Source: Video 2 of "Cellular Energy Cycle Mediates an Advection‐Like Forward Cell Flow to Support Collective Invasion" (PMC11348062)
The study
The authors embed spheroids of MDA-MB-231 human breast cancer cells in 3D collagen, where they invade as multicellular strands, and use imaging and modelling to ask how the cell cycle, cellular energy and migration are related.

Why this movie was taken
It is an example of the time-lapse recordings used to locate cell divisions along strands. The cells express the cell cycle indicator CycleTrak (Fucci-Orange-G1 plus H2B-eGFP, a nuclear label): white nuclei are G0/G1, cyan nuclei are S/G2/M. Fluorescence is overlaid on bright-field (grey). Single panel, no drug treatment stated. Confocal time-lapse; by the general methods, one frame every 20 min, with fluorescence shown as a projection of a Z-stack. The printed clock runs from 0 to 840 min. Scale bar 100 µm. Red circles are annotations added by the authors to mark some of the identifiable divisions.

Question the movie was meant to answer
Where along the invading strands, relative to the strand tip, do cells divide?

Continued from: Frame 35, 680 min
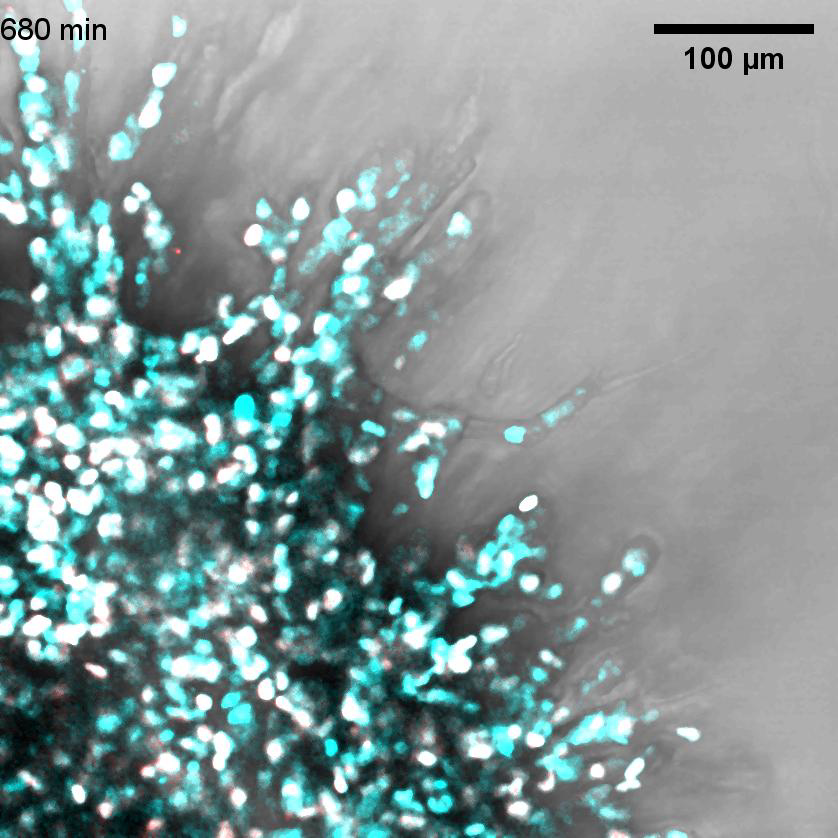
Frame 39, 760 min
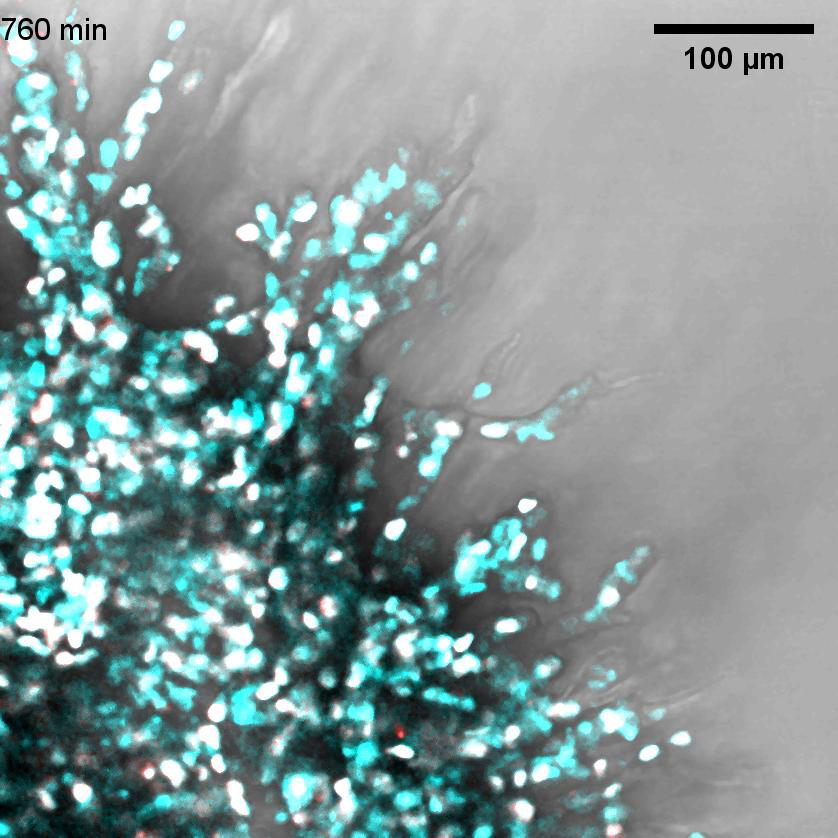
The thin file now gives its clearest division, directly behind a leader that stays in place with its protrusions extended. Its S/G2/M follower is marked at 700 min. By 720 min its compact H2B body has narrowed into a short bar across the track, probably a metaphase plate, and by 740 min two adjoining bodies replace it. They remain close at 760 min, fitting anaphase or telophase along the track. The chromatin gathering I read at 680 min as recovery from squeezing may instead have been mitotic rounding. Five hours is too short for another full cycle, so this cell is unlikely to be a daughter of the 420 min candidate.

A G0/G1 cell appears to move about 35 µm outward, stopping just behind the dividing pair, which may block the track.

In the lowest strand, a G0/G1 follower gains about 15 µm while its leader slips back slightly. In the lower file, the G0/G1 follower advances, then retreats, widening the gap behind the nearly stalled S/G2/M leader.

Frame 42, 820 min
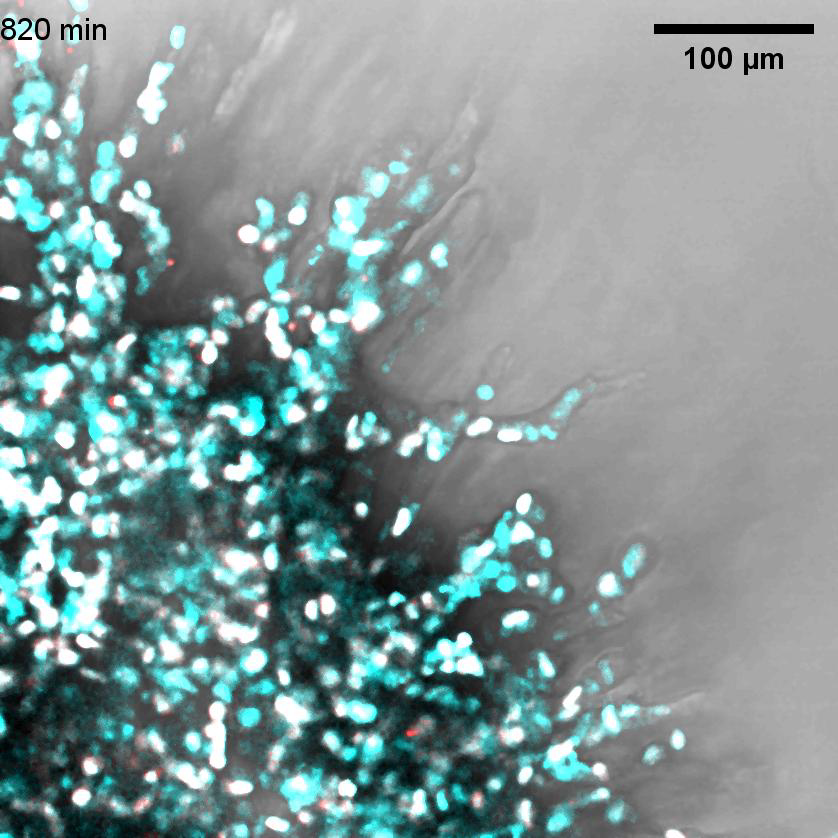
The thin file's division looks complete, and its daughters stay in the track behind the leader. Their two small H2B bodies, adjoining at 760 min, now sit about 11 µm apart along the file, which supports division along the track. Both still read as S/G2/M, as expected before the G1 reporter returns. The leader barely advances, its protrusion still extended.

Behind the pair, two G0/G1 cells move up together in the first 20 min and then nearly stop. The nearer gains about 10 µm and ends against the daughters; the other gains about 19 µm, nearly all by 780 min, and queues behind it. This fits the idea that the opened track carries followers until cells ahead block them, although the movie does not test the block itself.

In the lower file, the G0/G1 follower recovers about 7 µm, while the stalled S/G2/M leader's nucleus becomes a more compact oval. Relaxation, rotation or early rounding could explain that; I see no plate. The G0/G1 leaders of the middle and lowest strands hardly move, and no new marked division appears.

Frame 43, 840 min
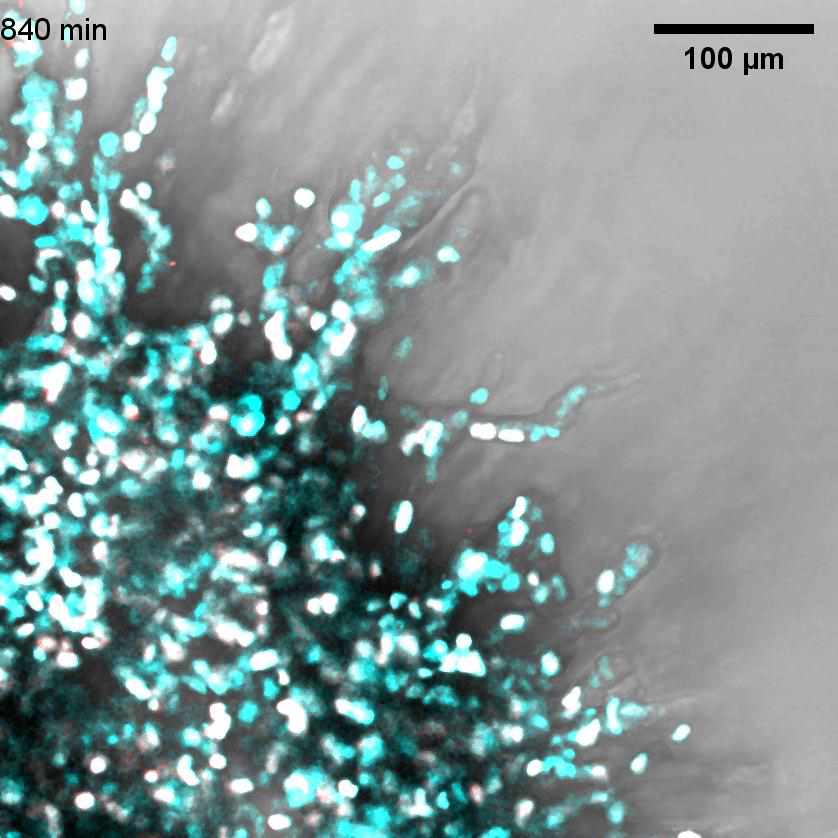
The thin file ends with its newborn daughters still in the track and migrating cells queued behind them. The two small S/G2/M-reading daughters stay close to where they separated, and their G0/G1 follower holds its place. The second G0/G1 nucleus turns into line with the track and closes up almost end to end behind it, so the daughters probably still limit traffic. The leader stays put.

In the lower file, the S/G2/M leader's nucleus is now broader, fainter and mottled, with no condensed chromatin. This weakens the early rounding I considered at 820 min and favours rotation or a change in depth. In the lowest strand, the G0/G1 leader gains about 5 µm while a cell behind it seems to drop back about 10 µm.

No new marked division appears. Across this movie, likely divisions occurred at one strand's front, directly behind leaders and near the spheroid edge. One spheroid cannot show which position is favoured, especially with core divisions hidden by overlap.

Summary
MDA-MB-231 cells leave the spheroid as collagen-embedded strands and thin files. The leaders probably open tracks by pulling on and cutting the matrix, and followers then use those tracks. Migration is halting. By 140 min one nucleus clearly leads the thin file. It still carries some G1 reporter, advances about 25 µm by 400 min as that reporter fades to the S/G2/M level, then gains little with its protrusions still extended. Followers in both reporter states advance, overtake, retreat or queue behind it.

Cells also divide within this traffic. Likely divisions occur:
- at the upper strand's front (about 140 min)
- in the short side file (260–300 and 440–480 min)
- behind the thin file's leader (420–440 and 720–820 min)
- in the lowest strand (about 460 min)
- near the lower invading edge (460–480 min)
- at the base of the left-hand strands (600–640 min)

Compact H2B bodies give way to pairs at these sites, and condensed bars come first at five of the eight. Daughters that can be followed still read as S/G2/M, as expected before the G1 reporter returns. At 840 min G0/G1 cells are queued behind the thin file's newborn pair.

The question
The movie answers this partly. Cells can divide along much of a strand, from front to base. Four of the eight marked divisions lie at a front or within about 45 µm of the foremost nucleus: the upper strand's front itself, the thin file twice (roughly 20 and 25 µm back) and the lowest strand (roughly 40 µm). Two lie in the short side file near the spheroid edge, one at the base of the left-hand strands and one near the lower edge. The tip therefore does not exclude mitosis, and the cells just behind a leader divide readily.

The movie cannot show a preferred distance. Only some divisions are marked, sparse fronts make divisions easier to see, and overlap hides the core. That comparison needs division rates per cell at each position, across many spheroids.

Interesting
1. The thin file's leader loses its remaining G1 reporter between 140 and about 400 min while its H2B signal holds, so it probably enters S phase while leading. It advances during that loss and stalls afterwards. It does not divide by 840 min, but only about seven hours have passed, so no delay in its cycle is needed to explain that. Confidence is moderate for the reporter loss and low for any link to the stall, since this is one cell. Tracking many leaders with a PCNA marker would test it.

2. Chromatin separates along the local track or strand in the upper strand (140 min), the side file (300 and probably 480 min), the thin file (440 and 740–820 min) and the left-hand file (640 min). In earlier work, the long axis of elongated MDA-MB-231 cells in 3D collagen predicted their division axis (PMC4872764), so track-imposed shape may keep daughters in line. Confidence is moderate for the alignment and low for the cause here. Microchannels of different widths, with or without LGN depletion, would test it.

3. Followers queue behind the thin file's dividing cell and its daughters (760–840 min), so mitosis may briefly block a narrow track. Confidence is moderate for the queue and low for blockage, since cells also stall without nearby divisions. Follower speed could be compared before and after mitosis in narrow and wide tracks, with and without mitotic arrest.

